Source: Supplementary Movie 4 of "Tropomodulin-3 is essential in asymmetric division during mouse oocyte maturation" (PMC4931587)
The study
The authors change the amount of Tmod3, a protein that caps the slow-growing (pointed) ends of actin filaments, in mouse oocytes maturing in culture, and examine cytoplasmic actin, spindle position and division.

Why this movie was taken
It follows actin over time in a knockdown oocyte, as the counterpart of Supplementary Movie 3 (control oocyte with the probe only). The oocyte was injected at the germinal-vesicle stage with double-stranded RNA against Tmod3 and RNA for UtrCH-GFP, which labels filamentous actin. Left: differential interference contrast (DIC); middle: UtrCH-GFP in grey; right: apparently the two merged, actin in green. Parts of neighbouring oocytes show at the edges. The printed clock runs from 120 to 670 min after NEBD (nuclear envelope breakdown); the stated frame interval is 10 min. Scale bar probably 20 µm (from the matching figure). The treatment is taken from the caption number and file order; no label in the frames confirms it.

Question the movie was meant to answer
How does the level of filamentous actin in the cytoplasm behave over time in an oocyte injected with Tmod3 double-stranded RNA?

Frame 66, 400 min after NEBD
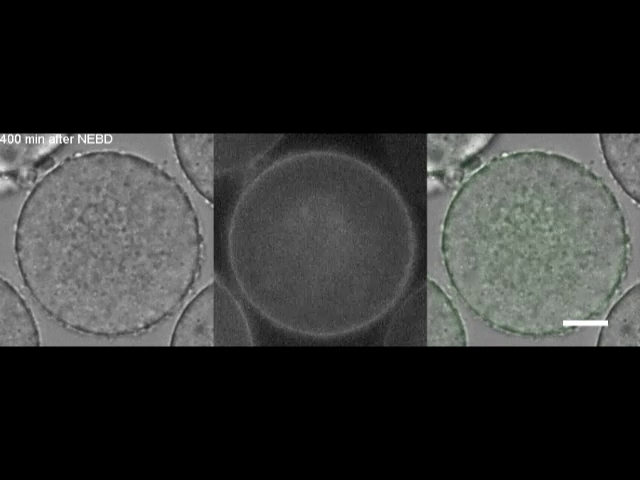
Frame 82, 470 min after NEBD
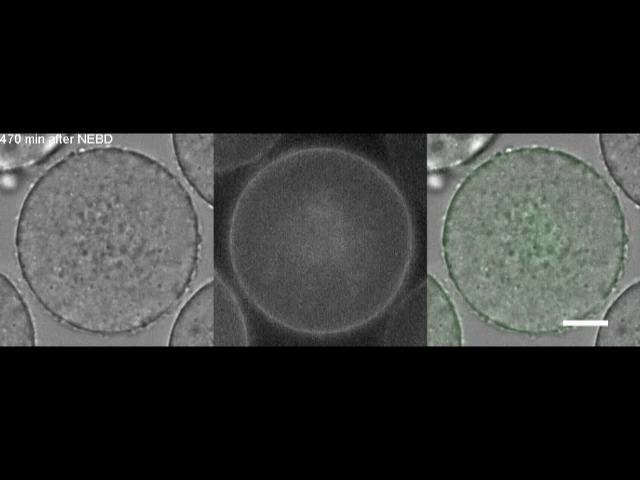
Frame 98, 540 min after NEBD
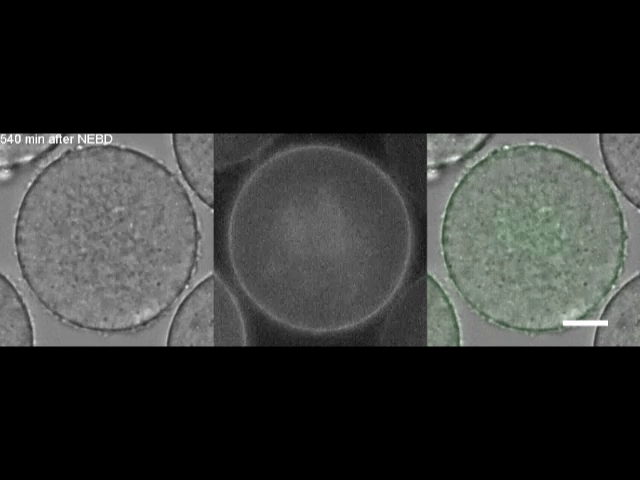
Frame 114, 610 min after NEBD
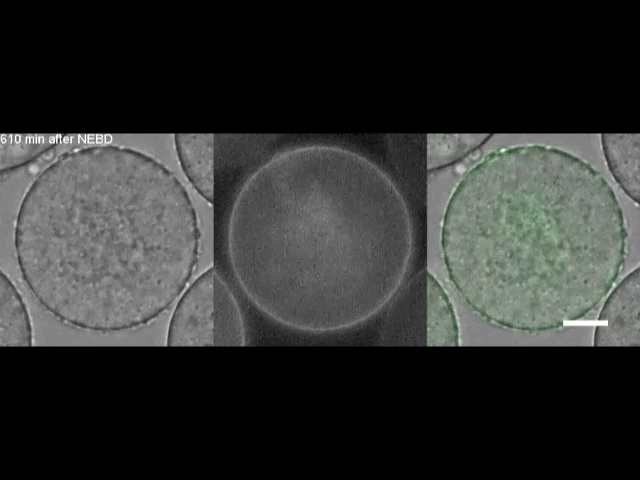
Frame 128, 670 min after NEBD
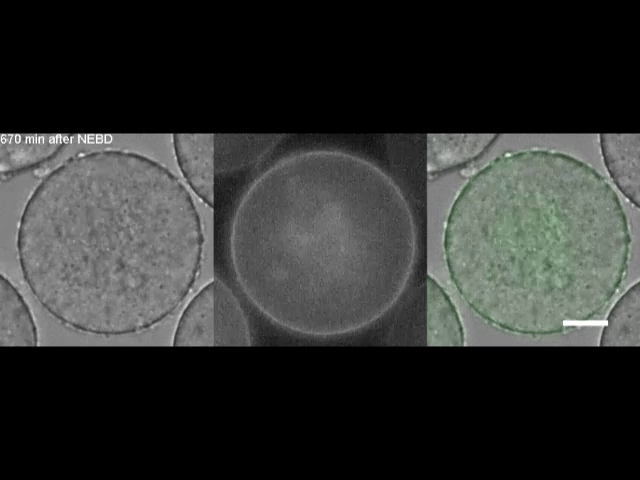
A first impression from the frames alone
Transient cortical actin gain above a dim pocket flanked by two bands, with no polar body. Seen: the arc brightens from about 560 min, two bands run inward around a dimmer pocket, and the arc fades by about 610-640 min without a bulge or furrow. Established: chromatin near the oocyte cortex can locally induce actin assembly. Inference: this may be an abortive polarisation, in which a spindle pole or chromosomes came close enough to signal but extrusion did not follow or was reversed. Reversible cortical polarisation would be unusual and could separate a migration defect from a division defect.

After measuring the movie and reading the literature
Brief actin cap beside a presumed cortical spindle
In one Tmod3-knockdown mouse oocyte, a patch of the cell edge briefly gains actin and bulges slightly above a dark actin-bordered pocket, much as in a normal oocyte about to make a polar body, but nothing in the movie marks chromosomes or shows other planes, so failed division is untested.

What cannot be tested comes first. This is one oocyte in one plane with one actin probe; chromosomes, microtubules and polarity proteins are not labelled. No second knockdown actin movie of maturation exists here. Whether a spindle caused the event, and whether division failed, are therefore inferences.

A mouse oocyte normally moves its spindle to the cell edge, where chromosomes induce an actin cap, then pinches off a polar body. Here cortical actin at the upper left rises from the level of the remaining cortex to 1.23 times it at 580 min and returns by 640 min. The rise is about three times the largest earlier fluctuation anywhere. Beneath it a dim pocket lies between two bands. A scan of all angles and times confirms this at 580 and 590 min only, 6.6 and 7.0 grey levels against an earlier maximum of 5.5. From 610 min one bright band fills the pocket and lasts to the end, a step the first reader did not list. The edge also stands out by 1-2 pixels, so 'no bulge' is not exact; no furrow is seen. The cell elongates along the same axis, but milder elongation on a similar axis came earlier. The opposite cortex rises slightly too.

Focus measures show no step. Neighbour contact is a poor cause: the neighbour lay there for hours without an arc like this, although pressed contacts can brighten cortex in the control.

The control oocyte shows a larger version: two bands reach the cortex and merge at about 570-590 min as a polar body appears. The best reading is a late meiosis I spindle near the cortex (about 80%). Against it, the single knockdown chromatin movie viewed keeps chromatin off the edge.

An aborted division is the less likely outcome. About 80% of 141 knockdown oocytes scored as having divided, against about 84% of 61 controls, so an unseen polar body above or below the plane is favoured. The small fall in radius decides nothing, as it partly recovers.

The paper's Fig. 3B shows an upper-left band and arc at 11-12 h without comment. The nearest paper opened, PMC6168559, already describes anaphase-triggered actin, late spindle movement, protrusion, and protrusions that recede. What is left as new is one unlabelled case in a Tmod3-knockdown oocyte. Z-stacks with labelled chromatin in several knockdown oocytes would decide it.

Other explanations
1) Aborted or reversed protrusion (about 20%). For: cap and bulge fade with no in-plane body to 670 min. Against: one plane only; about 80% of knockdown oocytes score MII. Missing test: z-stack with chromatin. 2) Contact with the upper neighbour (about 8%). For: the arc faces it; control cortex also brightens where pressed on a neighbour at 290-460 min. Against: the neighbour lay there from 120 min without an arc like this (sampled ratios at most 1.07); overlap would not give a pocket; a steady control contact near 190 deg shows no pocket. The neighbour's DIC look changes at 580-590, after onset. 3) Focus or display change (about 4%). Against: local change and flat focus measures; a small z shift bringing an existing cap into plane cannot be fully excluded. 4) Blebbing as in Supplementary Fig. 3 (about 5%). Against: this is a broad arc with a pocket below. 5) Other (about 3%).

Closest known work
Nearest, opened in passages: PMC6168559. Anaphase I onset triggers an F-actin rise, spindle movement into the cortex, protrusion and cortical actin thickening, and can replace failed earlier migration; transient protrusions recede in 3 of 16 nocodazole-treated oocytes, and recede on spindle collapse in 4 of 4. Same: sequence and even reversal. Differs: labelled spindles, no Tmod3 knockdown. PMC3690527 (opened in passages): Cdc42/N-WASP actin cap over the MI spindle; no fading cap without a polar body in the passages read. PMC3179692 (opened in passages): chromatin near cortex induces a cap. PMC7341875 and PMC9993042: abstracts only. Left as new: only that such an event is seen in 1 Tmod3-knockdown oocyte.

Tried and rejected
Strict both-flank scan: supports the pocket at 580-590 but not at 560, 570 or 600. In control Movie 3 the same scan does find bands (up to 9.6 before 540), so it works on a visible case, but its late peaks are mixed with contacts. Focus proxies: no step. Radius fall as proof of polar body: rejected, not specific. Elongation as unique to the event: weakened by earlier elongation. Neighbour registration to separate drift: inconclusive. In-plane polar body in DIC: none; bubbles from 590 resemble earlier debris. Automatic matching of Fig. 3B: not possible, file not in sandbox.

